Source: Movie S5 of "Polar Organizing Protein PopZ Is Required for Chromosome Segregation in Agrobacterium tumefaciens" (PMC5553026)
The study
The authors delete popZ in the rod-shaped bacterium Agrobacterium tumefaciens, which normally elongates from the new pole (the end formed at the last division), and use time-lapse microscopy to study growth, chromosome segregation and the positions of polar proteins.

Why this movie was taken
In the related Caulobacter crescentus, some histidine kinases need PopZ for polar localization. Here two similar A. tumefaciens kinases are followed in popZ-deleted cells. Left panel: PdhS1-GFP; right panel: DivJ-GFP. Green is the kinase fused to monomeric superfolder GFP, expressed at low level from a plasmid; it is not known if the fusions are fully functional. Grey is phase contrast. Live cells grow on an agarose pad at room temperature, wide-field, 100× objective. The frame interval is not stated, and no clock or scale bar is visible in the frames supplied.

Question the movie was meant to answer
Where are PdhS1-GFP and DivJ-GFP in cells lacking PopZ, and does their distribution change as the cells grow and divide?

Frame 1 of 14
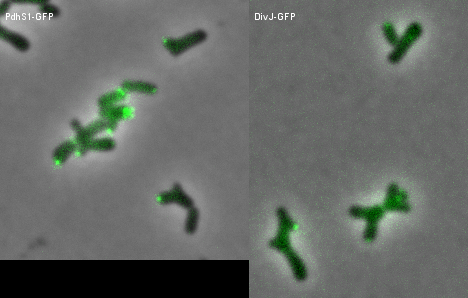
These Agrobacterium cells lack PopZ, a scaffold that in wild type gathers at the growing new pole. A normal rod inserts wall at that pole, divides at mid-cell and repeats the cycle. Without PopZ, growth sites and division are poorly confined. The bent, Y-shaped and multi-armed outlines in both panels fit that, with each extra arm probably an ectopic pole, although touching sister cells could mimic some branches.

PdhS1 and DivJ are related sensor kinases, thought to act through DivK, and ultimately the CtrA pathway, to link polar identity to the cell cycle. In Caulobacter, DivJ needs PopZ to reach its pole; the movie asks whether these kinases can find poles without it.

At the start, PdhS1 still concentrates at tips: the two isolated cells with clear foci each carry one at the end of a single arm, and the central cluster has several foci at ends or cell junctions, one very intense, over a diffuse pool. So PopZ is not strictly required for PdhS1 to form polar foci. DivJ is mostly diffuse, with one distinct focus beside a branched cell, probably on a short side bulge, and fainter signal at a few tips. A single frame cannot say which tips are old poles; growth will reveal that. Plasmid expression may also explain the uneven brightness between cells.

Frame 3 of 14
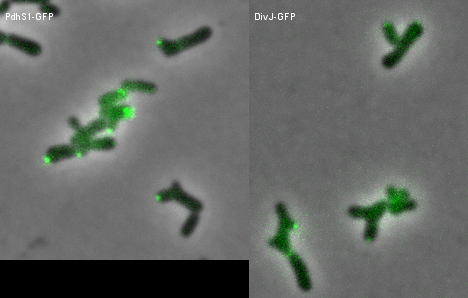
The popZ-deleted cells are growing, and existing PdhS1 foci stay with their tips as they do. In the central cluster, the focus-bearing end arm swings outward and lengthens slightly, carrying its focus along. The isolated upper cell also lengthens, keeping its focus on the short arm while a shallow waist with faint PdhS1 signal appears behind it, possibly an early division site. Such persistence suggests stable anchoring by something other than PopZ, but tip displacement alone cannot show whether wall was added there or behind it.

In the DivJ panel, the long arm of the lower branched cell moves away as its junction with the body narrows, leaving modest DivJ signal at the neck. This looks like constriction, though separation is not shown; the neck signal could be recruitment or membrane seen edge-on. The side focus stays put, while most DivJ remains diffuse. The Y-shaped cell extends and thickens at its focus-free lower end, so growth there needs no visible DivJ focus.

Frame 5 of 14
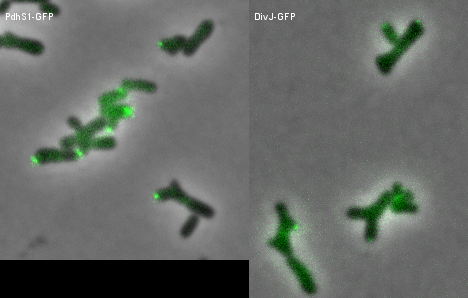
The isolated upper PdhS1 cell completes division: its waist deepens, then the two halves pivot apart at an angle. Only the shorter daughter keeps the tip focus; neither fresh pole gains a distinct one, and the faint waist signal fades. Without PopZ, PdhS1 thus stays at a pre-existing pole and is inherited unequally.

In the central cluster, the focus-bearing arm becomes a distinct rod as its inner part lengthens past a lobe emerging from its neighbour, while the PdhS1-marked tip is carried outward. That inner part is thinner than the outer half, so it could be newly made wall, the start of a constriction, or both. The junction focus was already there, so it probably belongs to the neighbour. In the lower cell, too, the end opposite the focus grows past the touching rod.

DivJ remains mostly diffuse. The middle branched cell extends an arm along its neighbours and the Y-shaped cell's lower end flares, perhaps splitting into two growth sites, with no strong DivJ focus at either. The narrow neck remains connected while its DivJ signal fades, weakening the case for stable recruitment.

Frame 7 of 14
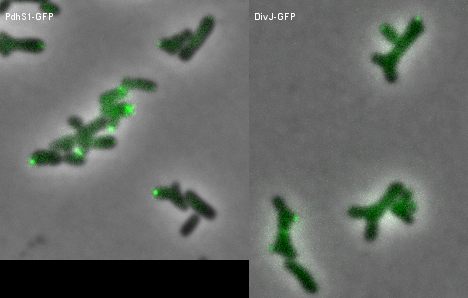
The popZ-deleted cells complete more divisions, and PdhS1 again goes to one product. The lower branched cell pinches apart and its halves slip past each other; only the branched half keeps the focus. In the central cluster the focus-bearing rod splits unequally: the outer product keeps the tip focus and releases a short fragment. The junction focus stays at the neighbour's edge, although the fragment still touches it.

The earlier-divided daughters now slide side by side as their fresh ends extend past one another, while PdhS1, now dimmer, remains at the opposite, older tip. New-pole growth therefore persists without PopZ and without a visible PdhS1 focus. The cell at the field edge shows the other side of the process: its rounded outer tip, bare until now, gains a PdhS1 focus before any division, so a pole can acquire the kinase without inheriting a focus.

In the DivJ panel, the narrow neck finally breaks, leaving no strong focus on either new end. The Y-shaped cell's flare resolves into two arms, the growth-pole splitting described in other popZ-deleted cells (PMC5686542). DivJ stays mainly diffuse; the side focus persists, and faint spots appear at another bulge and at the Y-shaped cell's end away from the flare, both too weak to interpret yet.

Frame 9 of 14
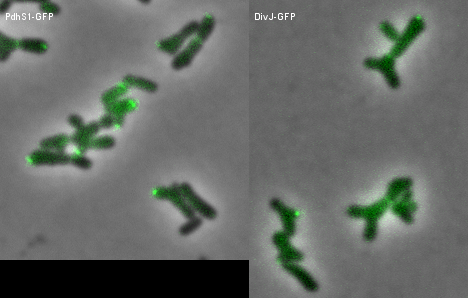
Two popZ-deleted sister cells now show how PdhS1 focus inheritance can even out: in the upper pair, the longer daughter, which left division without a distinct focus, gains modest PdhS1 signal at its outer, older end while its fresh end keeps growing. It is already narrowing in the middle, with weak PdhS1 at the waist. The field-edge cell's newly acquired tip focus also strengthens as a waist forms behind it. Both cells had probably synthesised or gathered enough kinase to fill a pole already competent to hold it. Established PdhS1 foci persist in the lower pair and on the cluster's end rod, as their opposite, recently formed ends extend past neighbours. The rod's fragment is pushed away and the junction focus stays behind, so that focus belongs to the branched neighbour.

In the DivJ panel, the lower chain divides again, and its halves slip out of line. The upper product keeps the side focus; the signal at the former waist does not become strong foci on the new ends. The Y-shaped cell and the extended arm of the middle branched cell also narrow, with weak DivJ at their necks. Recurrent neck signal hints at transient enrichment, but paired membranes over a brighter phase background could mimic it. DivJ is now distinct at the Y-shaped cell's end opposite its two growing arms, probably its older pole.

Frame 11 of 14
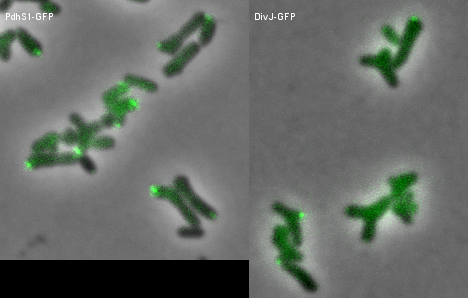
The PdhS1 pole that had filled from the diffuse pool passes through division intact. In the upper pair it is the longer daughter, the one that recently gained its focus, that splits unequally: its short outer product keeps the tip focus while the longer, released rod has none. Its sister keeps the original focus and elongates at the opposite, fresh end. The field-edge cell also divides, its waist signal disappearing as the outer product keeps the tip PdhS1 it acquired. In the lower pair, the sister that left division without a focus now gains a faint one at its older end, while its fresh end keeps extending. With the edge cell, this is a third gain, strengthening the idea that older poles fill from the diffuse pool, probably through a PopZ-independent anchor. In the cluster, the lobe, now a stout cell, comes away from its branched neighbour without a distinct PdhS1 focus at the break, and a new outgrowth appears there.

In the DivJ panel, the neck of the Y-shaped cell breaks and the rod's fresh end slides past its branched sister. DivJ is clear at the rod's opposite, older tip, with no strong focus at the cut ends. The middle branched cell's arm pinches to a thin, pale neck without a DivJ focus. The side focus also persists, so DivJ can occupy some poles without PopZ, although most remains diffuse.

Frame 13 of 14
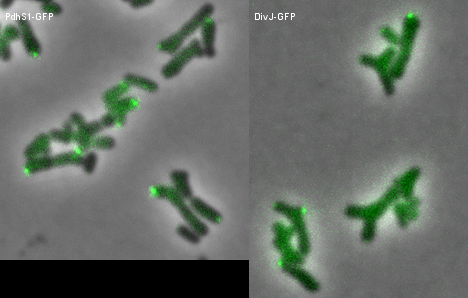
A second PdhS1 pole that filled from the diffuse pool now behaves like an established one. In the lower pair, the sister that recently gained a faint older-end focus constricts, then its halves bend apart. Its outer product keeps the tip focus, now brighter, while the other product and the fresh ends have none. As in the upper pair, asymmetric inheritance is re-created at division without PopZ, probably by an anchor tied to pole age. The short daughter in the upper pair lengthens at its fresh end, opposite its retained PdhS1. The focus-free rod it separated from widens at its own fresh end and splits into two short arms, again without a PdhS1 focus: pole splitting as reported for popZ-deleted cells (PMC5686542), which a PdhS1 focus neither marks nor prevents here.

DivJ is clearest at the same few sites. The upper rod's older-tip focus strengthens as its opposite end extends past its branched sister. The side-focus cell likewise extends its fresh end, and the small spot lower in that chain brightens, so it is probably real. The middle branched cell's arm completes its division: a bright gap leaves a rounded fresh end, which then slides alongside the released outer piece. The two smooth outlines lie against each other but are separate cells, with no DivJ focus at either cut end.

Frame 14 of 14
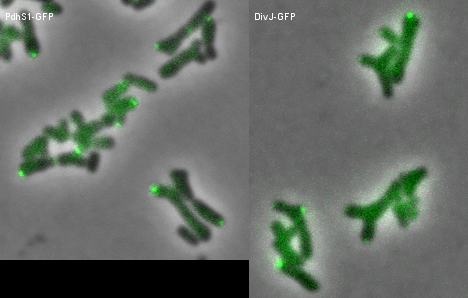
The PdhS1-marked rod at the end of the central cluster divides again, and inheritance is unequal once more. Its middle pinches to a thin, pale junction with only weak PdhS1 signal, and the halves tilt as the outer one moves away with the tip focus. Neither fresh end gains a distinct focus. The bright junction focus stays with the branched neighbour. Nearby, a small lobed cell also draws apart from that neighbour, without a PdhS1 focus at the break. The upper-pair cell that kept the original focus shows a weak PdhS1 patch near its middle, perhaps its next division site.

DivJ keeps its few sites: the side bulge, the upper rod's older tip, and the small spot in the lower chain, the last two at their brightest. Diffuse DivJ has also risen, but these foci have risen more, which suggests accumulation at poles. In the middle branched cell a gap reopens between the arm and its divided-off outer piece, which moves away as a separate cell.

Across the movie, both kinases can hold polar foci without PopZ through growth and division, PdhS1 more often than DivJ. In A. tumefaciens both have been reported at the old pole (PMC7003649), which fits the older tips marked here. What anchors them remains unknown, and without wild-type cells here, a partial role for PopZ cannot be excluded.

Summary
Agrobacterium normally adds wall at the pole made by the last division. PopZ gathers there, and in its absence cells branch and divide irregularly, yet many keep cycling. Times can be given only by frame.

PdhS1 foci mark tips from frame 1 and persist while cells elongate. The isolated upper cell divides by frame 5 and the lower branched cell by frame 7. The focus stays at a pre-existing tip, so only one product inherits it, while fresh ends extend past sister cells without a distinct focus. Three bare tips then gain PdhS1: the field-edge cell's outer tip (frames 6–9) and the older ends of two focus-free daughters (frames 8–9 and 10–11), probably from the diffuse pool. All three cells divide afterwards (by frame 10 for two, by frame 13 for the third), and each time only the outer product carries the focus. The cluster's end rod divides by frame 7 and again by frame 14, also unequally.

DivJ remains largely diffuse. A side-bulge focus persists throughout. An older-tip focus, faint at frame 7, is distinct by frame 9 and brightest at frame 14; a lower-chain spot, also faint at frame 7, brightens by frame 14. The lower chain, the Y-shaped cell and the middle branched cell's arm all divide (frames 7–12) without strong DivJ foci at the cut ends.

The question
Partly answered. Without PopZ, PdhS1-GFP still forms polar foci over a diffuse pool (frames 1–14). These stay at older tips through division (frames 5, 7, 10, 13 and 14), and some older poles gain a focus later (frames 7, 9 and 11). Inheritance therefore changes with each cycle, but the preference for older tips does not; it matches the old-pole position reported for both kinases in A. tumefaciens (PMC7003649). DivJ-GFP is mostly diffuse, with foci at a few tips or bulges that persist or strengthen (frames 1, 9 and 14). Weak signal at waists of both kinases does not become strong foci on new ends. There is no wild-type comparison, the fusions' function is uncertain and few cells are followed, so PopZ could still affect focus strength or frequency.

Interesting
Bare tips acquire PdhS1 (frames 7, 9 and 11), one of them before its cell divides. This suggests that a pole matures into a binding site, or that a limiting pool fills it. I am fairly confident of the gain, less so of the cause. Following pole age in many cells, with photobleaching and an expression series, would separate these.

Some small cells barely grow while their neighbours divide: the short rod touching the lower PdhS1 cell, the one beside the Y-shaped DivJ cell (frames 1–14), and the fragment released by the cluster's end rod (frames 7–14). Minicells and non-elongating cells are known in popZ-deleted cultures (PMC5686542). These may have received no chromosome, or be otherwise damaged. The arrest is fairly clear, the cause a guess. A DNA stain or labelled origins, with a fluorescent wall precursor, would test it.

Growing ends split in both panels: the Y-shaped DivJ cell's flare becomes two arms (frames 5–9), and a focus-free PdhS1 rod's fresh end does the same (frames 12–14), with no strong kinase focus at the split. I am fairly confident of the splitting, which other work also describes (PMC5686542). Pulses of fluorescent D-amino acid, alongside a marker for growth-pole proteins, would show whether both arms insert wall.

